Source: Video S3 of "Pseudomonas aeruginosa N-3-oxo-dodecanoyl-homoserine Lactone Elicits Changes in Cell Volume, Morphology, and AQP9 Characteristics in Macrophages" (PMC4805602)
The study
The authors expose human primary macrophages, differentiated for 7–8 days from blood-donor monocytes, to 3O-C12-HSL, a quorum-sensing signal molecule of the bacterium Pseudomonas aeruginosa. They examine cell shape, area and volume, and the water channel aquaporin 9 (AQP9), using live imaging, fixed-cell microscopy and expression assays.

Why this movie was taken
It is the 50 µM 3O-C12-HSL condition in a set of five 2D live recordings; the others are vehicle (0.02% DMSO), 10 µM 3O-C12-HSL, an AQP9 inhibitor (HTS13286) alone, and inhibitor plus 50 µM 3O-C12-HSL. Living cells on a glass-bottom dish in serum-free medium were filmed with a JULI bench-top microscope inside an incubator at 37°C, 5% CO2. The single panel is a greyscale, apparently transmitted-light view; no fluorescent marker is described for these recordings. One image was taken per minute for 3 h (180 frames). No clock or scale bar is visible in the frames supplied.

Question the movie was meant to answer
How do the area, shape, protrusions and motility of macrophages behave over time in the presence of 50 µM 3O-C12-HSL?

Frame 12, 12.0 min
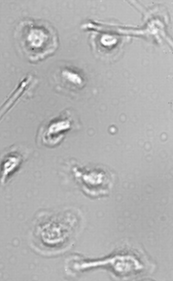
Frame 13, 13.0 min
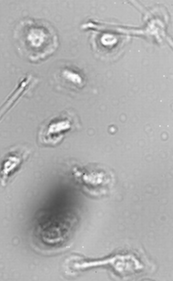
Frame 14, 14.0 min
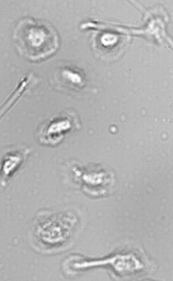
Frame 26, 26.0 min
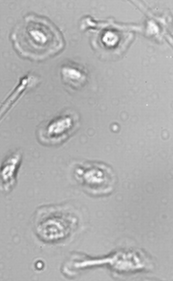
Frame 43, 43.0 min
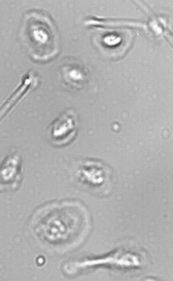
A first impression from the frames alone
The lamellar front may travel around the cell perimeter in one direction for hours, with opposite handedness in different cells. The notes treat changes of front as uncoordinated edge exchange, but read in order they look directional. In the compact cell the main rim lies lower-left at about 12-26 min, lower or lower-right by 47-73 min, on the right by 96-116 min, upper-right at 128-144 min, and upper to upper-left by 164-180 min. Its refractile body turns with it, from oblique through upright to lying across the cell. The spindle-shaped cell appears to sweep the opposite way: toward the left-margin cell at about 52-58 min, upper flank at 65-77, right at 93-116, lower side at 159-180. The fried-egg cell's thick rim also goes from right (77) through lower (96) and lower-left (123) to the outer flank (149-174). The small cell between the fried-egg and compact cells and the skirted cell by the long process keep their skirts mostly on one side, so an illumination or halo effect does not explain this. Lateral protrusion waves are known in other cells, usually faster. A slow, persistent turn of polarity could come from laterally biased actin assembly, neighbouring cortex that is refractory after retraction, or turning of the nucleus and microtubule organiser. It would explain vigorous protrusion with little net travel.

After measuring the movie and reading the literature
Two macrophages swing their fronts opposite ways
In this three-hour film, 2 of 7 measured human macrophages swing their spreading front about half-way round the cell, one anticlockwise and one clockwise, most simply as slow turning during crawling; the film does not firmly show that this is more than chance wandering of direction, or that the bacterial signal causes it.

Tests that failed come first. The claim needs a front more persistent than a random walk, and a usable control. The first is not established: for these two cells p ranges from 0.01 to 0.36 depending on the null, and the cells were chosen because they turned. The second could not be done: vehicle lamellae are too thin to segment reliably.

What is seen is nevertheless real in the pixels. In 2 of the 3 cells named (2 of 7 measured), the front sweeps one way for nearly two hours. In the compact cell the bright rim slides as one connected arc from lower right, through the right side, to the top and upper left, about 180° anticlockwise from 73 to 180 min; lamella width gives about 125°. Its body axis turns with it. Before 73 min its direction wobbles. In the spindle-shaped cell, after a spell with separate lower and upper rims, the surviving front sweeps about 200° clockwise (110° by the stricter method), without its body axis turning. A rotation measure that recovers a synthetic sweep exactly gives +140° and -160° for these cells over 15-175 min, and at most 20° for four others. Drift is 0.3 pixel or less.

The fried-egg cell fails: it carries several rims and alternates sides.

The most economical reading is slow turning during crawling. Both bodies follow arcs of the same sense as their fronts. That coupling is suggestive only: alignment of motion and front passes a shifted-time null in 2 of 6 cells using body tracks, not including the compact cell, and in 0 of 6 using outline centroids. A separate perimeter wave is therefore less likely but not excluded. Actin bias, refractory cortex and centrosome turning are untested.

One further cell, in the signal-plus-inhibitor movie, makes a similar clockwise sweep. No clean case was seen by eye in vehicle, but noisy vehicle profiles sometimes give equally large nets, so no treatment effect can be claimed.

The source paper reports area, polarity classes and protrusion events, not turning; Figure 1, Figure S1 and Table S1 plot or list area, and Figure 1C only shows stills of this field. Turning lamellipodial cells are already modelled and known (PMC5705165), ruffle bias sets turns in microglia (PMC6705860), and perimeter-travelling protrusions are described (PMC3914813). What remains is a slow, two-handed example in a few macrophages: a modest new case of a known kind.

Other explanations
Random versus steered turning cuts across the other readings, so these numbers need not add to one.
1. The turn is ordinary random reorientation, two long runs picked out of seven cells (about 65%). For: own-persistence p 0.08-0.36, block sign-flip p 0.06-0.31. Against: p 0.013-0.05 for two such cells by cross-correlation under pooled nulls.
2. A held turning sense beyond chance (about 20%). For and against: the same tests.
3. A lateral protrusion wave independent of locomotion (about 15%). For: connected rim sliding along the perimeter; spindle body axis does not turn; motion-front alignment weak. Against: compact body axis turns with the rim, and both bodies follow same-sense arcs.
4. Contact with the fried-egg cell steers the spindle (about 15% for its late part). For: contact from about 124 min. Against: most of its turn precedes contact.
5. Drift, focus or lighting artefact (about 2%). Against: drift 0.3 px or less, opposite senses.
6. Effect specific to 3O-C12-HSL (about 5%): untested, vehicle measurement fails.

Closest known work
Nearest, PMC5705165 (passages opened): model of lamellipodial cells, citing keratocytes whose path often changes from straight to circular; rotation radius comparable to cell size. Same: turning front and tight arc. Differs: model and keratocytes, steady rotation.
PMC6705860 (passages opened): crawling microglia, biased peripheral ruffles set turns. Same: macrophage-lineage cells. Differs: turns about every 2 min.
PMC3914813 (passages opened): protrusions travelling along the perimeter and lateral waves round spreading cells are known. Differs: not one front turning over 1.5-2 h.
PMC12387757 (abstract only): isolated epithelial cells with clockwise nuclear rotation. Differs: single handedness; here both senses.
Left as new: only the slow time scale and both senses side by side in human macrophages, in 2 cells plus 1; the literature search was limited.

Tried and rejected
Uniform footprint-minus-texture-centre vector for all movies: noisy in round cells, fails on thin vehicle lamellae; for compact it gave only +10° over 15-180 min (+116° after 75 min). Lower vehicle threshold: still unstable, so no treated-versus-control rate. Spindle reversal at 134-156 min: segmentation fault from contact, masked. Rim-brightness vector: fails for the skirted cell (neighbouring process) and conflicts with width in the early spindle (two rims). Footprint-centroid motion as a second test of front-motion coupling: not significant in 0 of 6 passing cells. Checks (no output) and 24 (error) failed.

